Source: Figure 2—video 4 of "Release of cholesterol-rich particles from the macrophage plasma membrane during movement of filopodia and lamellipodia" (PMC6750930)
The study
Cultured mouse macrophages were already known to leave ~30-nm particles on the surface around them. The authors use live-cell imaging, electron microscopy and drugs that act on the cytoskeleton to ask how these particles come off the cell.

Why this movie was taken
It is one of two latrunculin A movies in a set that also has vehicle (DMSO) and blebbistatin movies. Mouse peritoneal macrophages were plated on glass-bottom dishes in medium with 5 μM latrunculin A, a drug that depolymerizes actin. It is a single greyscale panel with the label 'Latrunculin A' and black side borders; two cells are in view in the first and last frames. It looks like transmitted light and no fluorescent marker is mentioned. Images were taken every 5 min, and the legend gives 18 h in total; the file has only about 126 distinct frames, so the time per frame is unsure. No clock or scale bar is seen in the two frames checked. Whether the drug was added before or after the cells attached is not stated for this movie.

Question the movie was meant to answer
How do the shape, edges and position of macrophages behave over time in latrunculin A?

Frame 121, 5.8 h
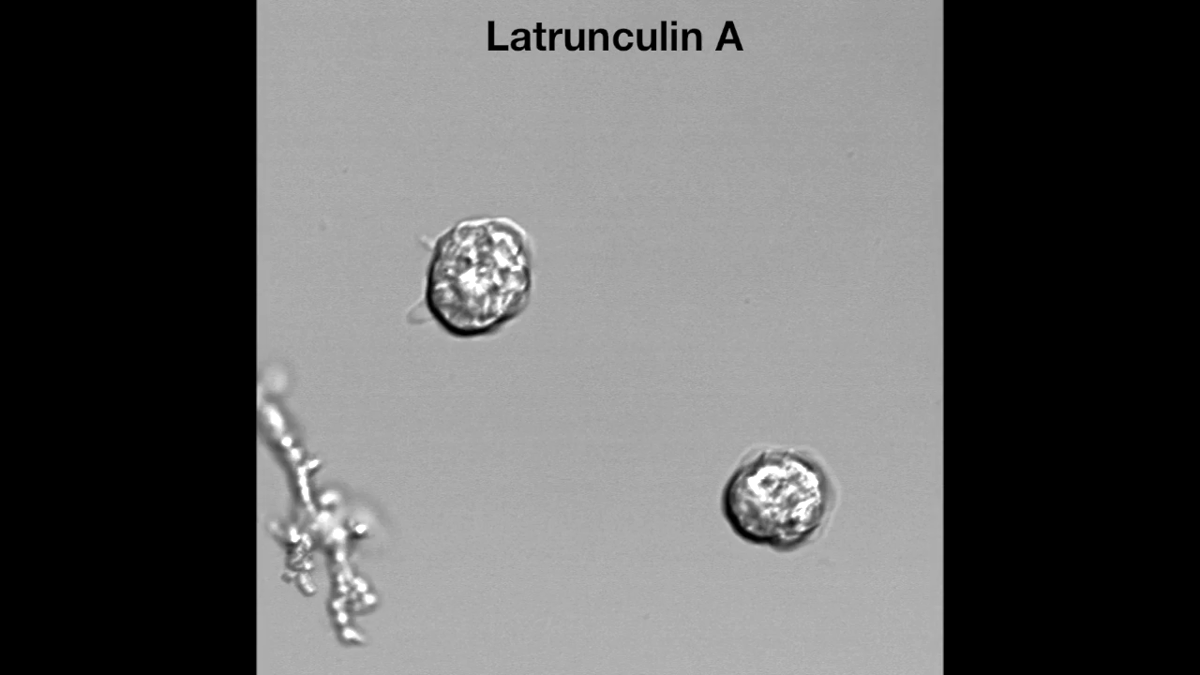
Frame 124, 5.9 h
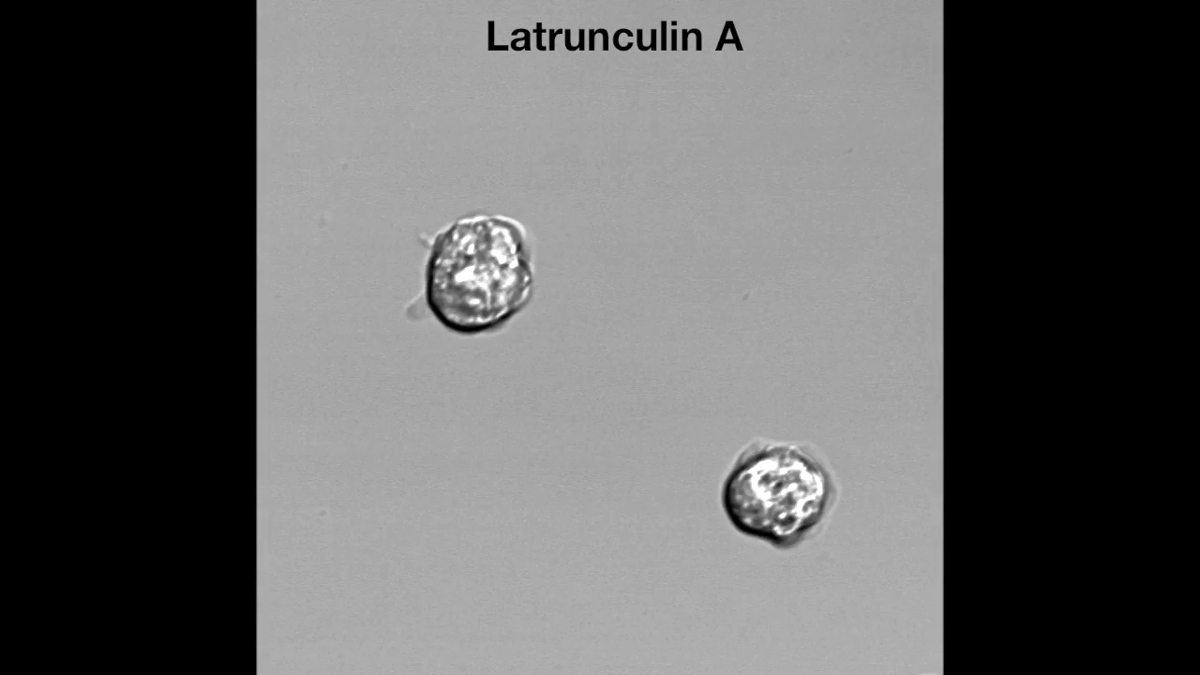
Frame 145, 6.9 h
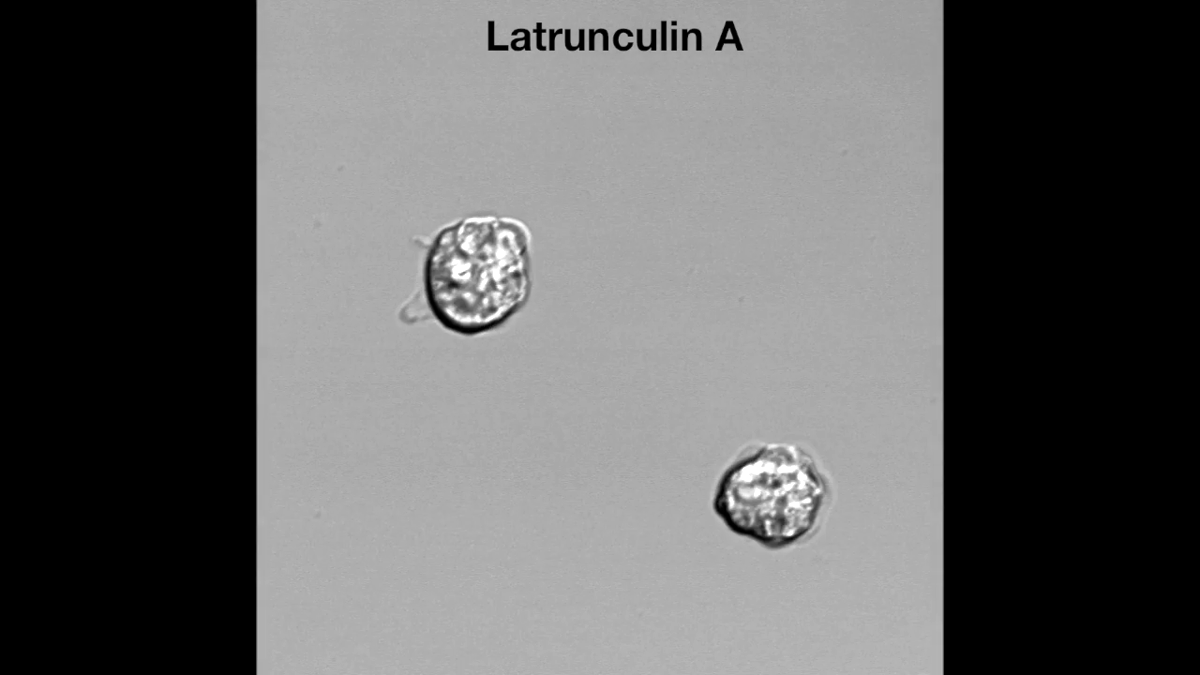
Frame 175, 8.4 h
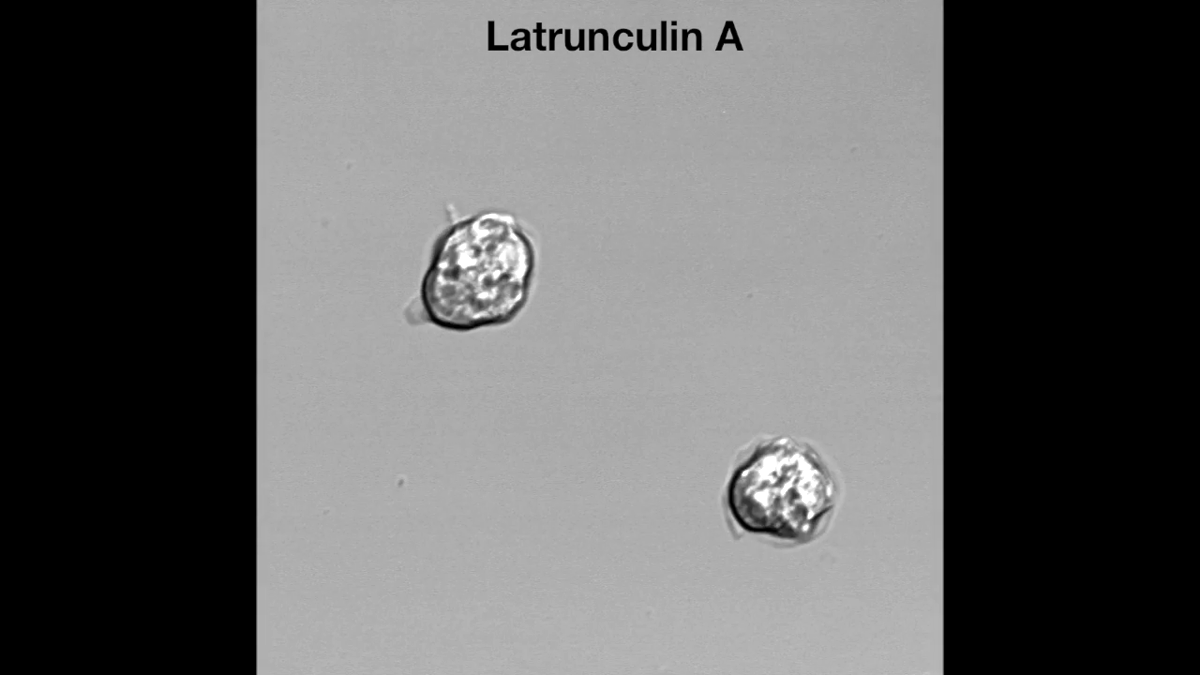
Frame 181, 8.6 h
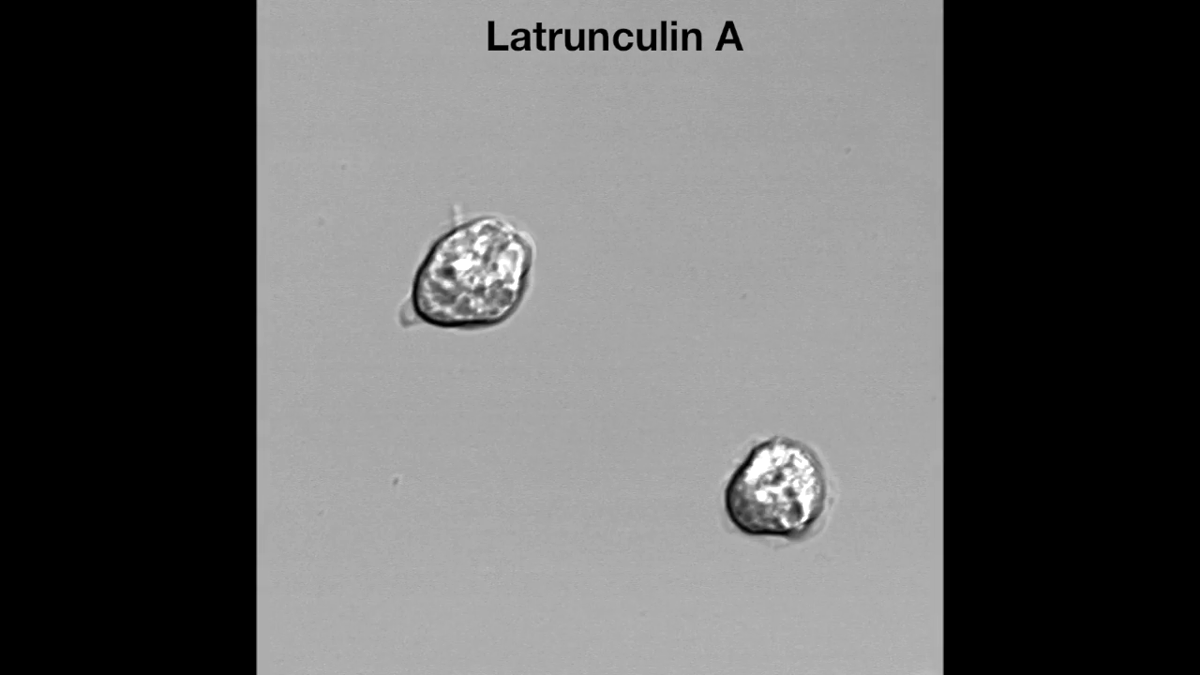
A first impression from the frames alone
A persistent organelle-poor membrane fringe stays in place while the granular body pinches inside it. Seen: a thin clear outline grows from about 4.6-5 h, rings much of the cell by 8.4 h, and is a continuous smooth contour by 12-14 h. At 12.2, 13.3, 14.1-15.9 and 17.5 h the body forms clefts, a waist or a taper, and the fringe bridges these instead of following them. Established: latrunculin A blocks actin polymerization, and ordinary blebs are normally retrieved as a new actin cortex forms. Inference: membrane may be held to the glass, or stand off as a broad blister, while a contractile body works separately inside. Neither the background nor simple rounding explains a lasting two-layer edge. If it is a glass-held skirt, it would be a candidate place for particles to stay on the surface without actin-driven crawling, but no particle can be resolved here.

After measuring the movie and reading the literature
A still membrane skirt around a moving body
In all four macrophages filmed in a drug that takes apart actin, a thin clear margin slowly grew out around the rounded cell, and in three of the four it clearly held its place on the dish while the granular body shifted and pinched inside it.

What could not be tested comes first: these movies have no z-stack, no actin or myosin marker, and no electron microscopy of the same cells. The height of the clear margin, what it contains and what drives it are therefore inference. One measurement also failed to support the reading: tracking the thin rim around the whole cell was inconclusive, and the upper cell's shape overlap was no better than that of an outline that follows the body.

What is seen is still real. Around the lower cell a faint outline widens while the granular body notches and tapers inside it, and the outline bridges the notches. The outer area grows in 4 of 4 latrunculin cells, by 28, 28, 16 and 34%, while body area rises by only 1 to 8%. So this is not a footprint left by a shrinking cell.

To ask whether the margin holds its place, I removed stage jitter with fixed specks and compared the outline with a null outline made by dilating each body to the same size, as a halo would do. The true outline's centre is steadier in 4 of 4 cells, and its coverage is more persistent in 3 of 4; the upper cell is the exception. On the lower cell's clean flank the rim stays within 2.4 px while the body edge ranges over 9.4 px. 

Is the margin on the glass? The paper's Figure 2A shows a cell pre-treated with latrunculin as a rounded body ringed by a flat smooth margin, with clean substrate outside. This favours a glass-held skirt over a blister, although it is one other cell, on silicon, and dried. The text passages read do not describe the margin or its growth. The suggestion that particles remain at the skirt is not supported: pre-treated cells left none in view, and rings appeared where cells had spread and then retracted.

Clear margins also occur in DMSO and blebbistatin cells, where they are structured and often broad, and small DMSO cells begin with narrow ones. The margin itself is thus not specific to the drug; the slow growth with a still edge is what stands out, and I did not measure edge stability in the controls.

The nearest known result is slow spreading of Vero cells in cytochalasin; adhesion alone can also advance membrane over particles. What is left as new is a multi-hour case in macrophages with the body moving independently. Adhesion, residual actin or slow loss of drug effect could each drive it. A membrane dye with an actin probe at the glass would decide.

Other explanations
1. Optical halo of the body edge (about 2% for the lower cell): a halo follows the body; the null outline built to do so does worse in 3 of 4 cells, and the lower cell's east rim holds to 2.4 px while the body edge moves 9.4 px. In the upper and video 3 left cells part of the measured margin may still be halo. 
2. Broad stationary blister standing off the glass (about 12%). For: smooth contour, rounded lobes on the upper cell in frames 73-145. Against: fixed footprint, faint contrast, flat margin in SEM. 
3. Residual or recovering actin drives a slow lamella (about 30% as the driver; compatible with a skirt). For: growth is gradual over hours; control cells have clear lamellae. Against: no ruffling or retraction seen at this sampling. Not separable without an actin probe. 
4. Membrane left behind by a retracting body (about 5%): the outline goes beyond its starting area in 4 of 4 cells. 
5. Dying cell (about 5%): bodies keep their area and keep changing shape to the end; the authors report recovery after wash-out in separate dishes.

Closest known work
PMC6310885 (opened at the cytochalasin passages; nearest): Vero cells in 30 nM cytochalasin D keep spreading, more so with myosin II also inhibited. Same: slow spreading with disrupted actin. Left as new: macrophages in latrunculin A, many hours, a margin that holds its place while the body moves within it. 
PMC6750930 (source, opened): pictures the margin by SEM, does not describe its growth. 
PMC2991294 (opened at passages): adhesion alone (passive zipper) can advance membrane over particles in COS-7 cells with cytochalasin D; different geometry. 
PMC4632591 (search abstract only): blebs are thought to retract by a re-formed cortex. 
PMC13064307 (search abstract only): an organelle-poor zone in coronin-null Dictyostelium contains filamentous actin, a warning that clear does not mean actin-free.

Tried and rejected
Whole-circumference rim tracking failed in shadowed sectors and did not favour the reading. First segmentation clipped video 3 cells and was redone. Specks could not be followed before about image 55 in the main movie, so position claims cover images 66-125 (lower cell) or 81-125 (all cells). The null outline was run for all four cells; the upper cell did not beat it on shape overlap. My earlier statement that control cells have broad lamellae from the first frame was too strong: small round DMSO cells start with a narrow margin. The idea that particles stay at the skirt is not supported: SEM shows none outside the pre-treated cell; underneath is unknown.

